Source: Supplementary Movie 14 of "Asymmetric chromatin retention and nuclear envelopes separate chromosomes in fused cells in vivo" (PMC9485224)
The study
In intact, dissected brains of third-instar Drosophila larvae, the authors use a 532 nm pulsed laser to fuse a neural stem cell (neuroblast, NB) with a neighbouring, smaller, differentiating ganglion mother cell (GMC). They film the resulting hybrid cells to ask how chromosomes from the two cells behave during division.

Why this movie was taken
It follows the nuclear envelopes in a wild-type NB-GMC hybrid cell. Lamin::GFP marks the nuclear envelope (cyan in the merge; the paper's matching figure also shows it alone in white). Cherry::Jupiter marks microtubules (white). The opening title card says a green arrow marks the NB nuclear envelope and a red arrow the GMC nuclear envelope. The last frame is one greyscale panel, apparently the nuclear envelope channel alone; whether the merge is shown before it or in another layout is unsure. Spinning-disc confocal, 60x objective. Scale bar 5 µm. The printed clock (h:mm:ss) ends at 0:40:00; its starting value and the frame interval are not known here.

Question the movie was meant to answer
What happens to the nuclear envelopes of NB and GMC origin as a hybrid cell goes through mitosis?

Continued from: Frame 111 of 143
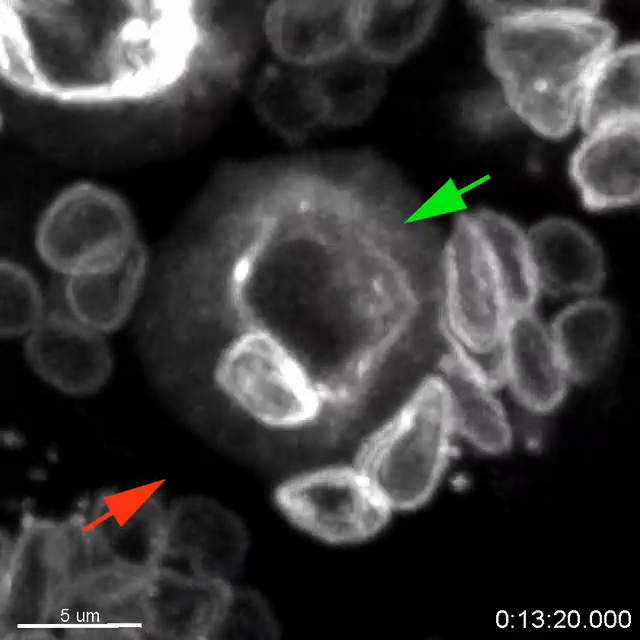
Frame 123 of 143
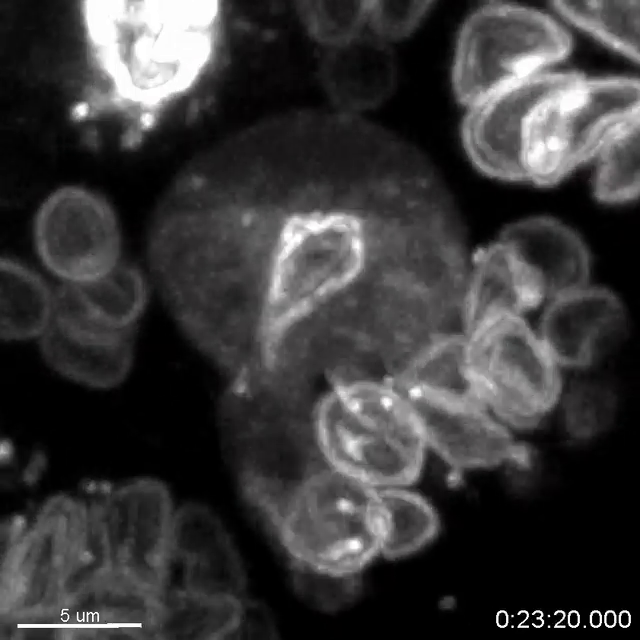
The GMC envelope finally breaks down, and the hybrid completes division and builds a new nucleus. By 15:00 the bright GMC rim has collapsed into fragments and by 16:40 only spots remain. The sheath's GMC flank is patchy while the opposite flank stays smoother. From 16:40 to 18:20 a Lamin::GFP band lies between two lamin-poor compartments, one in the neuroblast spindle and one where the GMC nucleus had been. In the merge the brightest microtubule bundle runs along this band. Envelope remnants may thus divide the two chromosome sets, but chromosomes are unlabelled and focus is shifting.

By 21:40 diffuse lamin surrounds one prominent dark patch in the large daughter, probably chromatin excluding it. Within 100 seconds a sharp, tailed rim encloses roughly that place. The tail points toward the constriction. Unfused neuroblasts extend their envelope toward the central spindle as they seal (PMC8491657), so this could be normal sealing or enclosure of trailing chromatin. No second rim is resolved there.

The neighbouring neuroblast began opening about three minutes later than the hybrid yet has a new rim by 20:00, taking roughly 8 minutes against the hybrid's 13. The late GMC may hold back mitotic exit through the spindle checkpoint, though one neighbour is a thin control.

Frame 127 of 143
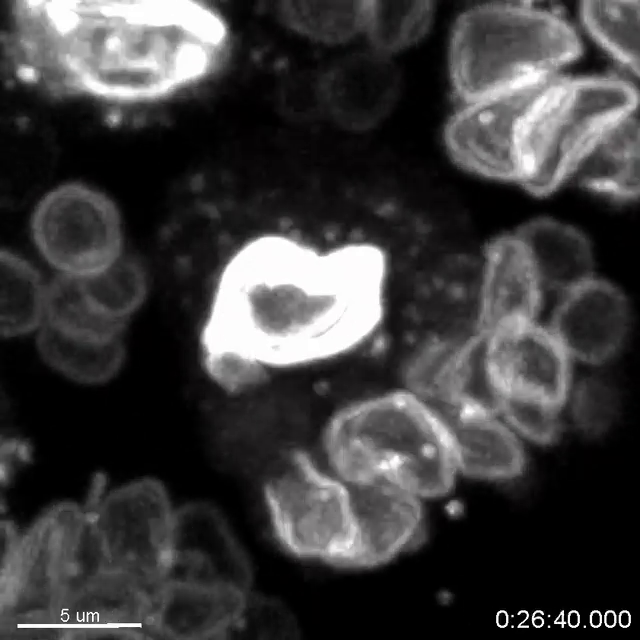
The large daughter is gathering its dispersed lamin into one fast-growing nucleus. Between 23:20 and 26:40 its Lamin::GFP rim brightens until the display saturates and its sectional area roughly doubles, reaching about 7 µm across, while the cytoplasmic haze drains away, as expected of nuclear import and lamina assembly after mitosis. An apical notch deepens from 25:00, where the merge places the aster.

The tail forks by 24:10 around a weak-lamin pocket, which becomes a bulb on a neck by 25:00; the neck then shortens until the bulb abuts the main shell. In fly neuroblasts, lamin assembly is delayed on broken chromosome fragments and their DNA tethers, which carry Aurora B, but no such delay was obvious on whole lagging chromosomes (PMC7289584). The lamin-poor bulb therefore need not mean intact trailing chromosomes; late sealing near the central spindle is equally possible.

In the small daughter, a tapered rim pointing toward the bridge emerges by 25:50, much weaker than its sister's. In unfused divisions the neuroblast keeps most of the envelope-membrane reservoir (PMC8491657), and a smaller lamin share could follow the same pattern. Overlapping progeny obscure exactly when it formed. No second full-sized envelope appears in the large daughter.

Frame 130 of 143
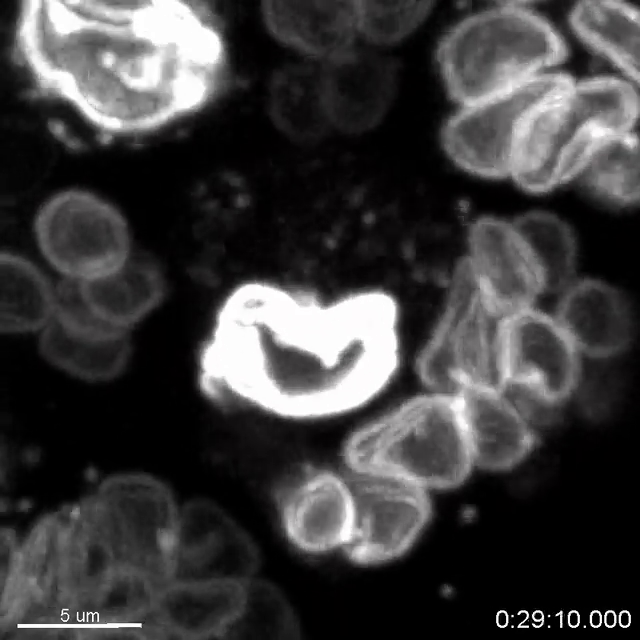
The large daughter consolidates its lamin-rich nucleus while mechanical load folds it. Between 26:40 and 29:10 the nucleus shifts about 2 µm basally and widens slightly, so the rapid swelling has slowed. The apical notch drives inward until the interior becomes V-shaped, matching the aster seen there in the merge. That interior also darkens by 27:30, perhaps as soluble lamin joins the lamina, though focus could contribute.

The weak-lamin bulb stays nearly in place while the main shell advances past it, leaving only a small bump. Nuclear displacement may therefore help absorb the bulb; active retraction of trailing chromatin is not required. By 27:30 a tiny pocket opens in the apical shoulder on the bulb's side of the notch, while the opposite shoulder, which later holds the larger pocket, stays solid. Each pocket is probably a separate fold.

The small daughter's open, tapered rim becomes a closed oval by 27:30 and then a ring about 2.5 µm wide as its tail fades, consistent with envelope closure and release from the bridge. Still no second full-sized envelope is resolved in the large daughter.

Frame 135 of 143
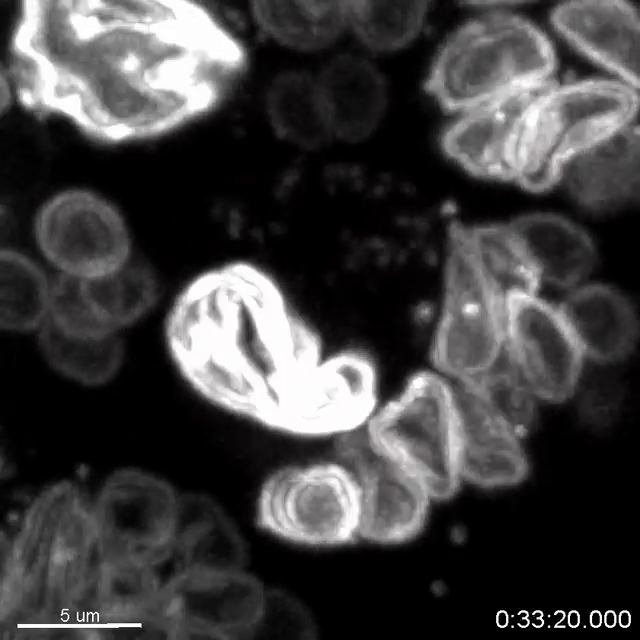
The large daughter's nucleus is tilting as well as bending, and the tilt is under way by 30:00. The larger lobe spreads about 1 µm toward the apical and outer sides, while the smaller lobe drops about 2.5 µm basally and abuts a progeny nucleus by 31:40. The notch cuts deeper until the interior pinches in two at 32:30. An off-centre push from the aster seen in the merge would explain both rotation and folding.

The smaller lobe's pocket enlarges mostly between 30:00 and 31:40, consistent with a fold opening as it bends. Pleats and pale pockets also appear on the larger lobe where the weak-lamin bulb had been. The bulb may be maturing into the main nucleus, though an oblique cut through folds would look similar.

The small daughter's inner rim hardly grows; its added width comes from nested Lamin::GFP layers on one side, which suits folding or tilt. In unfused divisions the small daughter's nucleus likewise stays about the same size after sealing, while the neuroblast's expands (PMC8491657). No distinct GMC-derived envelope is resolved.

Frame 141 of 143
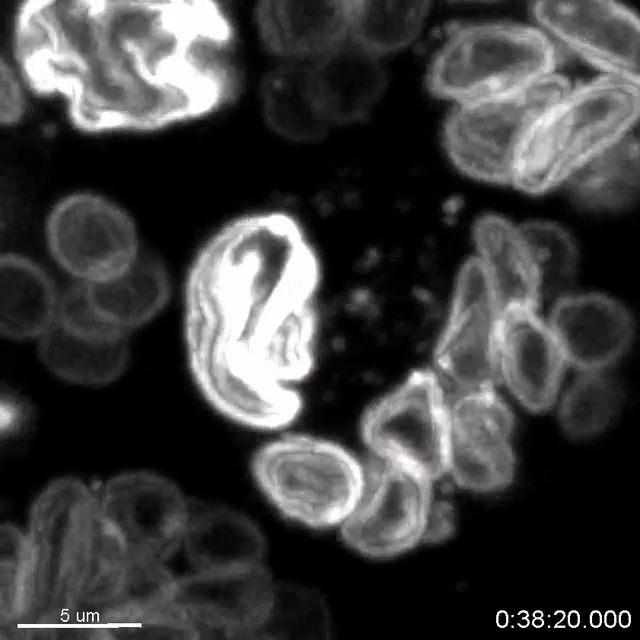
The large daughter's nucleus is rotating more than growing. Between 33:20 and 38:20 its smaller lobe retreats about 2.5 µm from the progeny nucleus it abutted, its larger lobe extends apically, and its long axis turns by roughly 60 degrees while its length stays near 9 µm. The aster seen in the merge probably turns the nucleus by pushing off-centre.

By 35:00 the interior forms one slit from the apical end around into the smaller lobe, evidence that the lobes share one nucleus. The slit then shortens basally and widens apically, while doubled lamina along the outer flank and pleats beside the notch show abundant slack envelope. The pocket blurs out of the plane by 35:50, so its fate is unresolved.

The small daughter's nested layers give way to a wider interior by 35:00 with little outer growth, supporting unfolding or tilt. No distinct GMC-derived envelope is resolved.

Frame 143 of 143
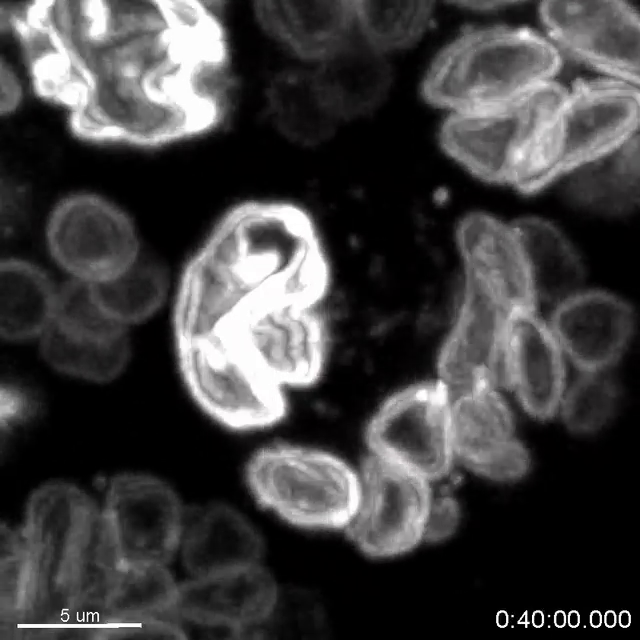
The large daughter ends the movie with its nucleus still folding rather than settling into a smooth sphere. Between 38:20 and 40:00 its dark slit shrinks to an apical pocket, while paler pockets with intermediate Lamin::GFP open along the outer flank. The infolded lamina becomes a wedge whose tip nearly meets the opposite rim, almost dividing the interior in this plane. Because the lobes shared one slit at 35:00, this is more likely a deep fold, perhaps pressed in by the aster, than a second nucleus; focus probably contributes.

The nucleus widens by just under 1 µm, which could be growth or unfolding. A neighbouring, presumably unfused neuroblast, which also divided during this movie, has an equally crumpled nucleus, so such folding need not reflect fusion.

The small daughter keeps its single nested-lamina nucleus. Overall, the GMC envelope opened after the neuroblast's, the hybrid took longer than its neighbour to rebuild a nucleus, and no separate GMC envelope was resolved afterwards. Without labelled chromatin, where the GMC chromosomes went remains open.

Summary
The hybrid puts a neuroblast nucleus and a GMC nucleus into what appears to be one cytoplasm, where shared mitotic signals act on two differently prepared envelopes. In prophase, opposed asters indent the neuroblast's slack, still-sealed lamina. Its Lamin::GFP shell opens toward the poles at about 9:10-10:00, as microtubules enter, then beads and shrinks to a faint sheath by 13:20. CDK1 probably drives this, with asters straining the lamina locally. The GMC nucleus stays closed beside the sheath while lamin fills its interior, then fragments at about 14:10-15:00, leaving spots by 16:40. As it opens, microtubules enter it and form a pole-to-pole bundle beside the neuroblast spindle by 15:50. From 16:40 to 18:20 a lamin band lies between two lamin-poor compartments. The spindle elongates by 20:00, and the sheath lasts until about 21:40. Division is asymmetric. By 23:20 a tailed rim forms in the large daughter, probably as CDK1 activity falls, and it swells rapidly until 26:40. A weaker rim appears in the small daughter by 25:50. From then to 40:00 the large nucleus shifts, rotates and folds around its aster, showing one main envelope in this plane.

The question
The movie answers this partly. Breakdown is clear: the neuroblast lamina opens first and the GMC's about five minutes later (frames 49 and 56 in the merge; 107, 111 and 123 in the lamin replay). Shared cytoplasm therefore does not synchronise them, although both disassemble in the same mitosis. Reassembly is less certain. One main envelope forms in the large daughter (frame 123) and no separate GMC-derived one is resolved through frame 143, which suggests a shared nucleus. However, chromosomes are unlabelled, focus drifts, and lamin does not report every membrane: unfused neuroblasts keep a fenestrated membrane around the spindle (PMC8491657). Remnants could therefore separate the two genomes during mitosis. GMC chromosomes could also have entered the small daughter.

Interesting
1. The hybrid takes about 13 minutes from neuroblast envelope opening to a new rim, while a neighbouring, presumably unfused neuroblast takes about 8. The excess resembles the GMC's delay, so unattached GMC chromosomes may hold the spindle checkpoint. The difference is clear, but it rests on one neighbour. Compare many cells, and repeat with the checkpoint disabled.

2. The GMC interior gains lamin by roughly 40% (10:00-13:20) while its outer rim and nearby progeny change little. Released neuroblast lamin may enter, or the GMC's own lamina may be loosening. Confidence is low to moderate. Photoconvert neuroblast lamin before breakdown, and follow an import reporter in z-stacks.

3. The new large-daughter nucleus carries a tail that becomes a lamin-poor bulb (23:20-26:40), later blending into the main shell. In another hybrid of this study GMC chromatin joins as a basal tail, and the unfused control shows none, so GMC chromatin is plausible. The lamin band at 16:40-18:20 hints that the sets were separate before. The bulb is clear; its contents are a guess. Label chromatin by parent together with lamin.

4. The aster and nucleus move basally together, then the nucleus folds and turns around the aster (26:40-40:00). Microtubules pushing from the apical cortex could do this. The association is strong, the cause uncertain, and a neighbouring neuroblast that also divided is equally crumpled. Ablate the centrosome, depolymerise microtubules after mitosis or inhibit dynein, and compare unfused cells.

